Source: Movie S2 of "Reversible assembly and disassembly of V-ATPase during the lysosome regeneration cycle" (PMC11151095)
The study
The authors use normal rat kidney (NRK) fibroblasts. Cells fed 30 mM sucrose for 24 h form sucrosomes, which are swollen endolysosomes; later uptake of invertase, which digests the sucrose, starts the reformation of lysosomes from them. The authors study how the proton-pumping V-ATPase is regulated during this cycle.

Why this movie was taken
It belongs to tests of the dynamin inhibitor dynasore on this process. A live NRK cell containing sucrosomes was incubated for 2 h with 0.5 mg/ml invertase, with 80 µM dynasore present for the second hour. Red is Magic Red cathepsin B substrate, which releases fluorescent cresyl violet when cleaved and so marks the contents of cathepsin-active compartments; membranes are not labelled separately. Single panel, confocal time lapse, labelled "+ Dynasore". The printed clock runs from 00:00 to 18:35 (apparently min:s) over 318 frames, about 3.5 s apart. Scale bar 5 µm.

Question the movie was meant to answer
How do the shape and behaviour of cathepsin-active compartments change over time after invertase uptake when dynamin is inhibited?

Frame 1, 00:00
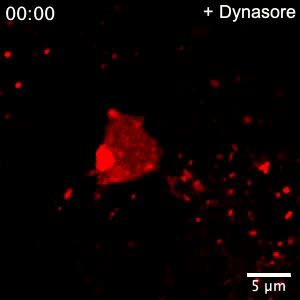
The NRK fibroblast is being tested on how it turns swollen endolysosomes back into lysosomes. Mammalian cells cannot digest sucrose, so endocytosed sucrose draws in water and swells the endolysosomes where cathepsins are active, forming sucrosomes. Invertase reaching them by endocytosis splits the sucrose into glucose and fructose, which can leave, and water follows. In other work, the surplus membrane is then drawn into tubules that are cut off to reform lysosomes, with dynamin 2 implicated in cutting during autophagic lysosome reformation. Dynasore should show whether that step fails here, although it also has dynamin-independent effects. Adding it in the second hour left the first hour for uninhibited invertase uptake.

At the start, one cathepsin-active compartment, about 7 by 9 µm, dwarfs the puncta scattered through the cytoplasm. Its outline is angular, with drawn-out corners, whereas a taut vacuole would be round, so it has probably already lost volume or is under pull at those corners; a tight cluster of compartments is also possible without a membrane marker. Cleaved Magic Red is unevenly distributed, with an intense body 2–3 µm across at one edge, either concentrated content or an adjoining endolysosome. The puncta are probably smaller endolysosomes; one frame cannot show whether any came from the large one.

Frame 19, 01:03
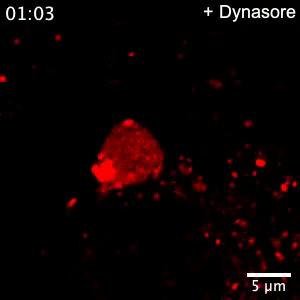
The large cathepsin-active compartment is being reshaped without being consumed. Its drawn-out corners shift and retract within ten to twenty seconds, and by 01:03 the side away from the intense body is a smooth dome, while overall size has barely changed. Such pliability suits a slack endolysosome that has lost some water and is intermittently pulled, probably by motors or attached cytoskeleton, with corners relaxing when the pull eases. Because the dim body deforms as one unit, a loose cluster is now less likely, though not excluded.

The intense body stays at the edge but ends lobed, perhaps distorted or overlapped by neighbours. Small bright spots appear and shift along the rim; they could be buds, docked endolysosomes or vesicles lying above or below. No long tubule or clear separation from the large compartment is seen, but one minute is too short to credit dynasore. Many puncta change position, so vesicle movement continues under the drug.

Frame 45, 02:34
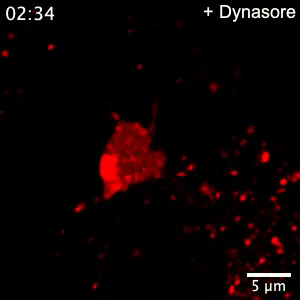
The large endolysosome is now putting out tubules, the kind of intermediate from which lysosomes are thought to reform, so dynasore has not blocked tubulation. After rounding up by 01:17, it sends a faint strand from one shoulder at 01:24. By 01:38 the strand is about 3.5 µm long and reaches the rim; it shortens to a beaded stub by 01:52 and is gone by 01:59, a first full cycle of extension and retraction within about 35 s. A second process rises from the same shoulder by 02:13 to 02:20 and is about 4 µm long at 02:34. The dim signal suits a narrow lumen holding little cleaved Magic Red. Kinesin-1 pulls such tubules along microtubules during autophagic lysosome reformation, and probably a similar motor acts here.

Beside the tubule base the outline caves in, leaving a blunt lobe, and the opposite edge tapers beyond the intense body. A concave outline strengthens the case for slack, surplus membrane, although a neighbouring organelle could be pressing in. The visible profile shrinks only a few percent, and one optical section cannot prove volume loss. No tubule scission is evident, and it is too early to call that a dynasore effect.

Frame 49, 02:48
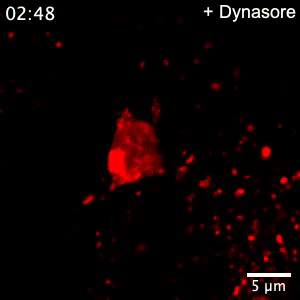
The endolysosome shrinks in profile within seconds while its tubule proves unstable. From 02:34 to 02:48 its profile drops by about 13%, from roughly 39.5 to 34.5 µm², and no piece of that size leaves it. The dim contents barely brighten, whereas water loss should concentrate trapped cleaved Magic Red, so the slack compartment has probably changed shape out of the optical plane at least in part.

The tubule shortens within about 4 s, ending in a small bulb near the shoulder, then re-extends over the next 10 s as a broader process. Cleaved Magic Red now fills it more visibly, so it probably has a wider lumen, though some of the earlier thin length may simply have left the focal plane. By 02:48 it is a spindle about 3 µm long, with a dim gap between it and the parent. The gap could mark scission despite dynasore, but a constricted or out-of-focus neck would look the same.

The parent stays pliable. The cleft beside the tubule base fills out, the blunt lobe becomes a sharp corner, and from 02:45 a second peak rises on the opposite shoulder, where a small punctum had hovered; the peak may have reached it or fused with it. Probably motors are pulling at several points. The intense body persists, so contents have not mixed evenly.

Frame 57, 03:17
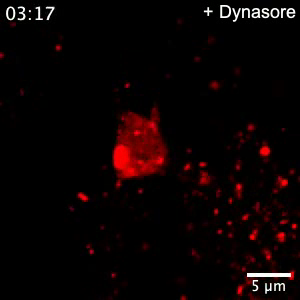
The endolysosome's tubule was probably never cut off. The process that looked detached at 02:48 is by 02:55 a continuous, thin strand about 5 µm long from the shoulder, beaded at 02:59, and it then shortens and broadens to a stub of about 2 µm that is still attached at 03:17. The earlier gap was therefore most likely a narrow or out-of-focus neck, although separation followed by refusion cannot be excluded. Extension without release is what blocked dynamin would predict, but in NRK cells without the drug endolysosome tubules also often retract (PMC5026700).

On the opposite shoulder the peak subsides, then a thin strand projects at 03:13 and is gone by 03:17. A punctum remains beyond it; this could be a released tip, but a vesicle passing nearby is equally plausible. Below the intense body, the tapered tail narrows to a bead on a faint neck, still not clearly separated. The main body changes little in size, so these brief pulls on slack membrane remove little of it.

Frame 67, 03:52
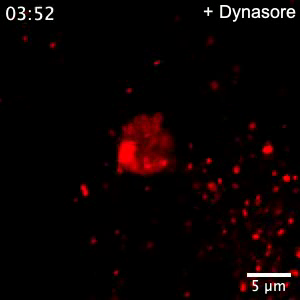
The endolysosome takes its tubule back instead of clearly releasing it. The process stays attached to the shoulder as a stub of about 2 µm until 03:45, with brief thin extensions, then by 03:52 broadens into a blunt lobe continuous with the parent. Slack membrane probably flows back once motor pull weakens, as expected if the neck was never cut. However, a small elongated punctum now lies about 6 µm beyond the lobe; motor transport could carry a released tip that far in 7 s, so scission is not excluded, although a passing vesicle is equally plausible.

Other pulls are briefer. The corner facing the crowded puncta is drawn to a point at 03:24, sends a faint strand about 3 µm toward them at 03:31 and then rounds off, and the opposite shoulder forms a peak at 03:41 that is gone by 03:45. The bead below the intense body ends closer to it, so it was probably still tethered. With these extensions reabsorbed, the parent is rounder, yet its profile has fallen a further 7% or so, to about 31.5 µm², roughly a quarter below its size at 02:27. Reabsorbed membrane with a smaller profile suits loss of fluid, though part of the change may lie out of the section.

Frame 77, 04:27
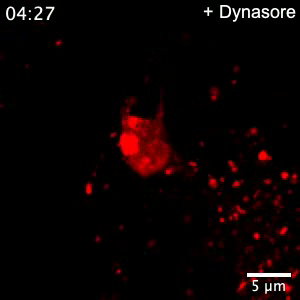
The endolysosome now forms tubules from both shoulders at once, so dynasore still leaves tubulation active. The original shoulder re-extends a thin process by 04:09; it shortens and bends sideways at 04:20, then stretches to about 3 µm by 04:27. Above the intense body, a faint strand seen at 03:59 reaches by 04:06 a punctum that was already there at 03:52, and by 04:16 it is a curved tubule of 5–6 µm with the punctum at its tip. It then shortens from one frame to the next to a hooked stub of about 2 µm at 04:27, and the punctum leaves its place as the tubule withdraws: retraction is by far the likeliest reading. The punctum may be a docked vesicle or the tip of a tubule previously too thin to detect.

Probably motors pull repeatedly on slack membrane while uncut necks let it return. A similar elongated punctum reappears beyond the original shoulder at 04:16, making passing vesicles a likelier explanation for the one at 03:52. Toward the crowded puncta, a bright spot ends just outside the rim, either budding or docked. The parent becomes more angular but loses little area.

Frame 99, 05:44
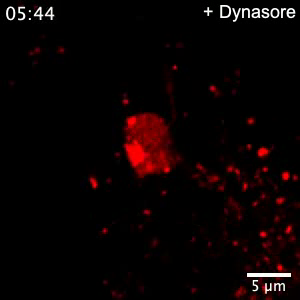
The endolysosome now holds one tubule out far longer than before, and branches and adds others. The tubule on the original shoulder reaches 4–5 µm by 04:41, shortens and thickens by 04:52, then extends to 6–7 µm by 05:20 and keeps roughly that length through 05:44, forking briefly near its base at 05:34. At 05:44 its base is very faint, but the tubule has not moved away. Sustained pull on a tether that does not break is compatible with impaired scission under dynasore, but uninhibited tubules may also persist. A faint swelling partway along may be the start of beading or a pocket of content.

On the side below the intense body a second, thinner process appears at 05:13, reaches 3–4 µm at 05:27 and is a stub again by 05:34, so tubulation is not confined to the shoulders. The other shoulder's stub has flattened into a dome by 04:41, supporting retraction. Puncta seen beyond it from 04:52 could be released pieces or passing vesicles. The bright spot facing the crowded puncta stays at the rim, so it is probably docked or tethered. The intense body stretches and becomes irregular by 05:44, while the parent's profile holds near 30 µm², as expected if narrow tubules remove little volume.

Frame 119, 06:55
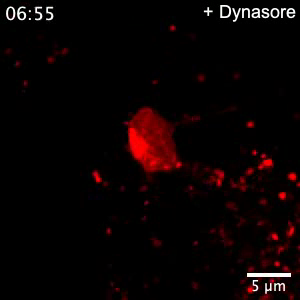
The endolysosome pulls its longest tubule back while a new one grows from the same shoulder in another direction. By 05:51 the 6–7 µm tubule has collapsed to a short, forked stub, so its faint base at 05:44 was probably not a cut. A sideways arm of that stub lengthens from 05:58 and by 06:16 is a strand at least 5 µm long joined to the shoulder, probably drawn along a different microtubule. It stays out, with its base fading and returning, and by 06:55 the shoulder is drawn to a point in line with a beaded segment and a fainter streak about 7 µm out. The drawn-out shoulder suggests a tether still under tension, but the gaps could be narrow necks, out-of-focus stretches or real breaks, so scission remains open.

On the opposite shoulder, a bright body juts outward at 05:55, returns to the rim, then breaks up and largely disappears by 06:44. Meanwhile the intense body spreads along that edge with a sharp, straight border. The two may have merged, or the small one left the focal plane; the border suggests an adjoining compartment or dense content that does not mix.

The parent ends angular, its profile unchanged near 30 µm². Since the start it has moved about 3 µm toward the crowded puncta, and an elongated punctum on its far side has kept pace, as if tethered to it or carried by the same cytoplasm.

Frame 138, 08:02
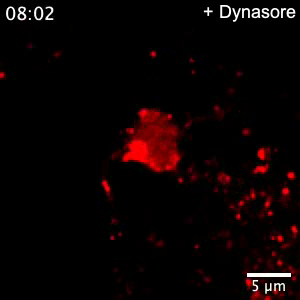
The endolysosome keeps its long sideways tubule out for the whole minute. It appears as a nearly continuous strand of 6–7 µm in most views from 07:09, and clearly at 07:41 and 07:51, so the gaps at 06:55 were most likely narrow or out-of-focus stretches. By 08:02 the strand is fainter and beaded, with a gap at its base; earlier gaps healed, so this is weak evidence for scission.

A second tubule grows from the side of the intense body. It appears by 07:16, is distinct at 07:23 and already points toward the elongated punctum that has kept pace with the parent. By 08:02 the intense body is drawn to a corner and a faint curved strand nearly reaches the punctum, which has shifted slightly. The punctum could be content lodged in the tubule or a separate endolysosome it is contacting. The intense body deforms with this pull but keeps its sharp border, which suits an adjoining compartment, or dense content trapped there.

The parent becomes knobbly, with bright spots on its rim that could be stalled buds or docked vesicles, and at 07:41 a short strand leaves its top. Its profile does not shrink, so tubulation is still removing little.

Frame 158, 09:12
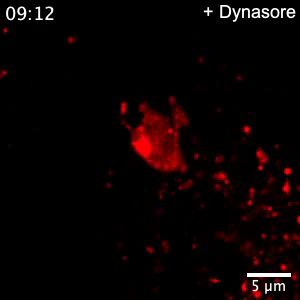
The endolysosome's tubules branch, retract and regrow while apparently staying tethered. Beside the intense body, the elongated punctum is drawn in: between 08:05 and 08:15 it travels toward the parent along a visible bent strand, part of which still trails beyond it at 08:12, and becomes the bright tip of a process about 3 µm long. It shortens to a rod, lies against the rim at 09:02, and by 09:12 sits about 3 µm out in a new direction on a faint, beaded strand. It may be content lodged in the tubule or a separate endolysosome that was captured and towed; as it was there long before any strand was visible, neither is excluded.

The long shoulder tubule is continuous again by 08:12 to 08:26, so the gap at 08:02 was probably not a cut. It forks near its base from about 08:19, as if motors pulled it along two microtubules. By 08:44 the sideways arm is gone and the other stands about 5 µm tall, then collapses into a broad lobe. Another tubule rises nearby at 09:02 and is a short, beaded stub by 09:12.

Membrane keeps flowing out and back without clear release. From 08:44 the main profile falls by about a tenth, to roughly 27 µm², while the broad lobe stands apart from it, so some of its contents may simply have shifted into the lobe.

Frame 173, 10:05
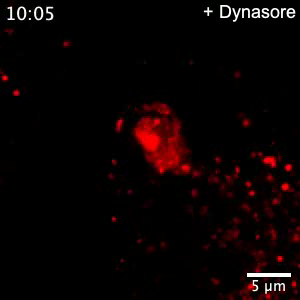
The endolysosome's shoulder tubule now widens and folds back over its parent instead of detaching. By 09:30 it is a bulb on a thin stalk; it then broadens, bends across the top by 09:47, and by 10:05 forms an arc that joins the parent along one side, with a dark cleft between them. Fluid and content can evidently enter through a neck that stays open. In untreated NRK cells, too, these tubules carry cleaved Magic Red (PMC5026700), so filling alone does not show impaired scission, and a separate compartment lying against the rim is not excluded.

The parent turns mottled from 09:58, with dim patches among brighter strands. Probably its slack membrane is buckling or infolding as volume falls, but a shift in focal plane could contribute; its main profile is only slightly smaller.

The rod near the intense body loses its visible strand by 09:23, yet stays within about 2–3 µm of the rim. An unresolved tether seems likelier than release, but scission remains possible here. Facing the crowded puncta, a bead brightens at the corner by 09:58, either a stalled bud or a docked vesicle.

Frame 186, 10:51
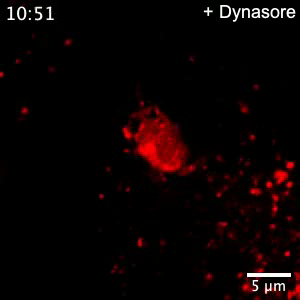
The endolysosome's surplus membrane is now gathering into a small meshwork at one end instead of leaving as separate lysosomes. The folded arc becomes an outward lobe by 10:19, settles back, then thins from 10:44 into strands around dark gaps by 10:51, with a faint beaded process starting about 2–3 µm outward. Tubules that keep growing without being cut could loop and overlap like this; crowded vesicles could look similar.

The main body becomes a smoother oval by 10:37, so the earlier mottling was either reversible buckling or a change of focal plane. At about 5 by 7 µm its profile is now roughly a third smaller than at the start. Most of that loss came before 04:00 and around 09:00, with long plateaus between, so steady water loss alone does not explain it; episodes of reshaping, or of fluid and membrane moving into tubules, probably add to it.

The intense body spreads and blurs along the edge, so dense content may be starting to mix. The rod swings around but ends within 1 µm of the rim, favouring a tether or docking over release. The bead facing the crowded puncta stretches outward yet stays at its corner.

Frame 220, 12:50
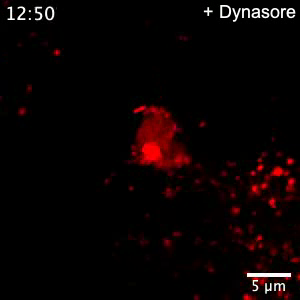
The endolysosome loses its meshwork and keeps its bright, content-filled rod close, again without clear release. The dark gaps between strands fade after 11:12, and by 12:50 that end is a smooth dome, so the looped tubules probably collapsed back into the parent, although they may have left the focal plane. What appears to be the same rod moves from the flank round to the dome. At 11:51 it forms the tip of a hooked strand joined to the parent, which strengthens the case for a tether, perhaps swung by motors switching microtubules.

The intense body rounds into a compact disc about 2 µm across with a sharp border by 12:12 and stays that way, so the suggestion at 10:51 that its content was mixing looks wrong. It is more likely a separate endolysosome pressed against the parent, or a dense core. A process beside it at 12:29 shrinks to beads by 12:50; retraction seems likeliest, but fission is possible. The parent's profile changes little.

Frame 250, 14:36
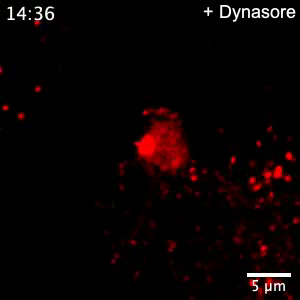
The endolysosome is now forming tubules at both its dome and the intense body, still without a clear release. The intense body shifts to the parent's edge by 13:08 and stretches toward a process that reaches about 3 µm by 13:26 and 4–5 µm, curved and beaded, by 13:43. Its inner part is lost from view by 14:04, leaving a pointed corner, but dim beads persist where its outer part lay, about 3 µm from that corner, so it did not simply withdraw. Either a thin neck no longer shows, or this piece was cut. A tubule here could belong to an adjoining endolysosome or arise from parent membrane lying over dense content.

The content-filled rod blends into the dome at 13:26, then caps a tapered peak by 14:01, supporting a tether. From about 14:18 the peak bends over, and by 14:36 a beaded arc about 4 µm long spans the dome across a dark gap, probably the rod's tubule stretched and folded back, although fission into several pieces would look similar.

Facing the crowded puncta, the drawn-out corner rounds off, leaving beads within about 1 µm that may be docked, tethered or released. The main profile is slightly smaller and rounder, perhaps because membrane lies in the arc.

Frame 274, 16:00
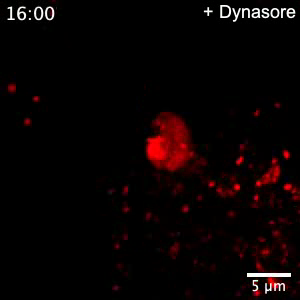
The endolysosome again gathers in its outlying membrane at the dome, while a thin tubule beneath it may end in release. The beaded arc is replaced by a compact, content-filled rod beside the flank at 14:50, which makes fission into several pieces less likely. The rod bends by 15:04 and is fainter by 15:18. At 15:22 to 15:25 a bright spike stands on the intense body where the rod lay; at 15:28 a spot sits just beyond it, and by 15:32 both are gone. The rod was probably taken up through the intense body, though it may have left focus.

Below, the dim beads left earlier by the curved process are joined from about 14:40 by an arch to the parent's underside, making a bent strand of about 4 µm that lasts until 15:14. This suggests a thin tubule that had stayed tethered. It then shortens, and by 15:39 an isolated bead remains with no visible link: a candidate for scission despite dynasore, unless the neck is too thin to detect.

The intense body extends a short, irregular process at 15:46, largely withdrawn by 16:00, leaving a cleft between it and the dome. The dome, peaked at 15:32–15:46, relaxes to a smooth curve; the profile hardly shrinks. Beads facing the crowded puncta lose their place near the rim after 14:50, and may have been released or only docked. Among those puncta, an angular body about 3 µm long appears by 16:00: clustered or fused endolysosomes, or one entering focus.

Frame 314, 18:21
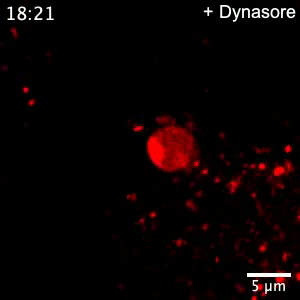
The endolysosome rounds up without shrinking further while cathepsin-active pieces gather around its dome, another hint of release. By 16:46 small pieces line the flank above the intense body. They brighten by 17:11 and form two bodies by 17:21, one about 2 µm away. At 17:57 a bright body lies just beyond a peak of the parent, as if on a stretched neck. By 18:21 a rod and a dimmer strip lie outside a nearly circular parent about 5.5 µm across, with no visible link. Incomplete inhibition or dynamin-independent scission could have freed them, but unresolved tethers have misled before.

The profile stays near 24 µm², so what changes is its shape: it was about a quarter longer than wide at 16:00 and is nearly round at 18:21. Relaxed pull would round it, and so would surplus membrane moving into the outlying pieces, which leaves less slack around the same contents; tilting could also contribute.

The intense body is now a sharp-edged lens inside one smooth outline, making undispersed dense content plausible again, alongside a tightly pressed neighbour. The angular body among the crowded puncta resolves into separate puncta by 16:25, so it was probably a transient cluster.

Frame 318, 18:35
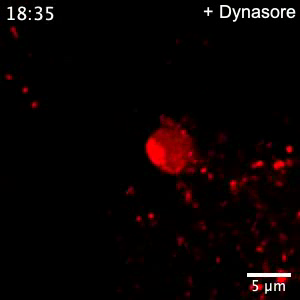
The endolysosome ends the movie still extending and holding tubules, so the case for release at 18:21 weakens. The dim strip that looked free beyond the dome touches it by 18:28 and slants out of it as a broad process by 18:32; it was probably tethered all along, though docking is possible. The brighter rod disappears between 18:25 and 18:28. It remains a candidate for release, but could have retracted or left focus.

On the side away from the dome, a faint strand appears at 18:28 and by 18:32 points to an elongated body already there. By 18:35 this body lies about 1 µm nearer the parent, with a patchy link: probably a tubule contacting a neighbouring endolysosome, or a thin existing tether.

The parent stays near 5.5 µm across and the intense body remains distinct. Over 18 minutes, tubulation continued without proven scission and left one large compartment about 5 µm nearer the crowded puncta than at the start. That is compatible with dynamin-dependent cutting, but endolysosome tubules in untreated NRK cells also often retract while only some break off (PMC5026700), so matched untreated cells would have to show what dynasore changed.

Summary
Indigestible sucrose swells cathepsin-active endolysosomes with water. Invertase splits it, the sugars and water can leave, and slack membrane can be pulled into tubules, from which lysosomes are thought to reform once the tubules are cut. With dynasore present, this NRK cell's large endolysosome starts about 7 by 9 µm and angular (00:00). It extends and retracts a first tubule by 01:59, extends another by 02:34, reabsorbs it by 03:52, and forms tubules from both shoulders by 04:27. One reaches 6–7 µm by 05:20, then collapses by 05:51; another lasts from 06:16 past 08:26. Motors on microtubules probably do the pulling. Tubules then fold back (10:05), form a transient meshwork (10:51) and a beaded arc (14:36), while bright rods linger nearby, probably tethered. Possible released pieces appear at 15:39 and 18:21, though one of those at 18:21 is soon continuous with the parent. The visible profile falls in steps, from about 41 to 30 µm² mostly between 02:27 and 04:00, and to about 24 µm² by 15:00, ending nearly round and 5.5 µm across. The dim contents brighten by only about a fifth, less than expected if trapped product were simply concentrated, so water loss may not be the whole explanation; movement out of the section, or loss or bleaching of the product, could contribute. The compartment also moves about 5 µm toward the crowded puncta.

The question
With dynasore, the large compartment keeps deforming and tubulating, but most of its tubules retract, fold back or apparently stay tethered, and one large compartment remains. Gaps suggesting cuts at 02:48 and 08:02 were followed by continuous tubules at 02:55 and 08:26. This is compatible with impaired scission but does not prove it. In NRK cells without the drug, sucrosomes given invertase also put out many tubules of which only some were seen to break off, and endolysosome tubules often retract (PMC5026700). In Movie S1 of this study, whose caption lists no dynasore, tubules longer than 10 µm stay attached for about five minutes. The movie answers partly: 00:00 and 18:35 show the overall change, 03:17 an attached stub, 07:51 a long strand, and 12:50 a rod beside the dome. Scission is not excluded, because small pieces vanish or separate and dim strands fall below detection. One cell cannot show that dynamin inhibition is the cause.

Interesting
First, the intense body stays distinct for 18 minutes, and tubules leave beside it. It could be a pressed neighbour that does not fully fuse, or a dense core. In Movie S1 similar, smaller bright bodies sit inside a single V1G1-EGFP-labelled membrane, at corners that also send out tubules, which makes dense content the likelier reading. A LAMP1 membrane label and photobleaching of its contents would settle it here.

Second, a bright elongated punctum keeps pace with the parent for minutes, is then drawn in along a visible strand (08:05–08:15), and a similar rod circles the rim before a bright spike on the intense body at 15:22 suggests it is taken up there. It could be content lodged in a tubule or a captured endolysosome. I am fairly sure of the towing, and unsure that it is one object throughout; two-colour dextran loading would tell exchange between endolysosomes from recycling within one.

Third, one shoulder repeatedly sends out tubules in changing directions, forking from about 08:19. A persistent membrane domain might recruit motors there. I am moderately confident of the repeated use, less of the cause; imaging microtubules and kinesin-1, then depleting it, would test this. Dynasore also destabilises actin filaments independently of dynamin (PMC4396812), and actin helps start such tubules in autophagic lysosome reformation (PMC6697732), so dynamin depletion should be compared with the drug.

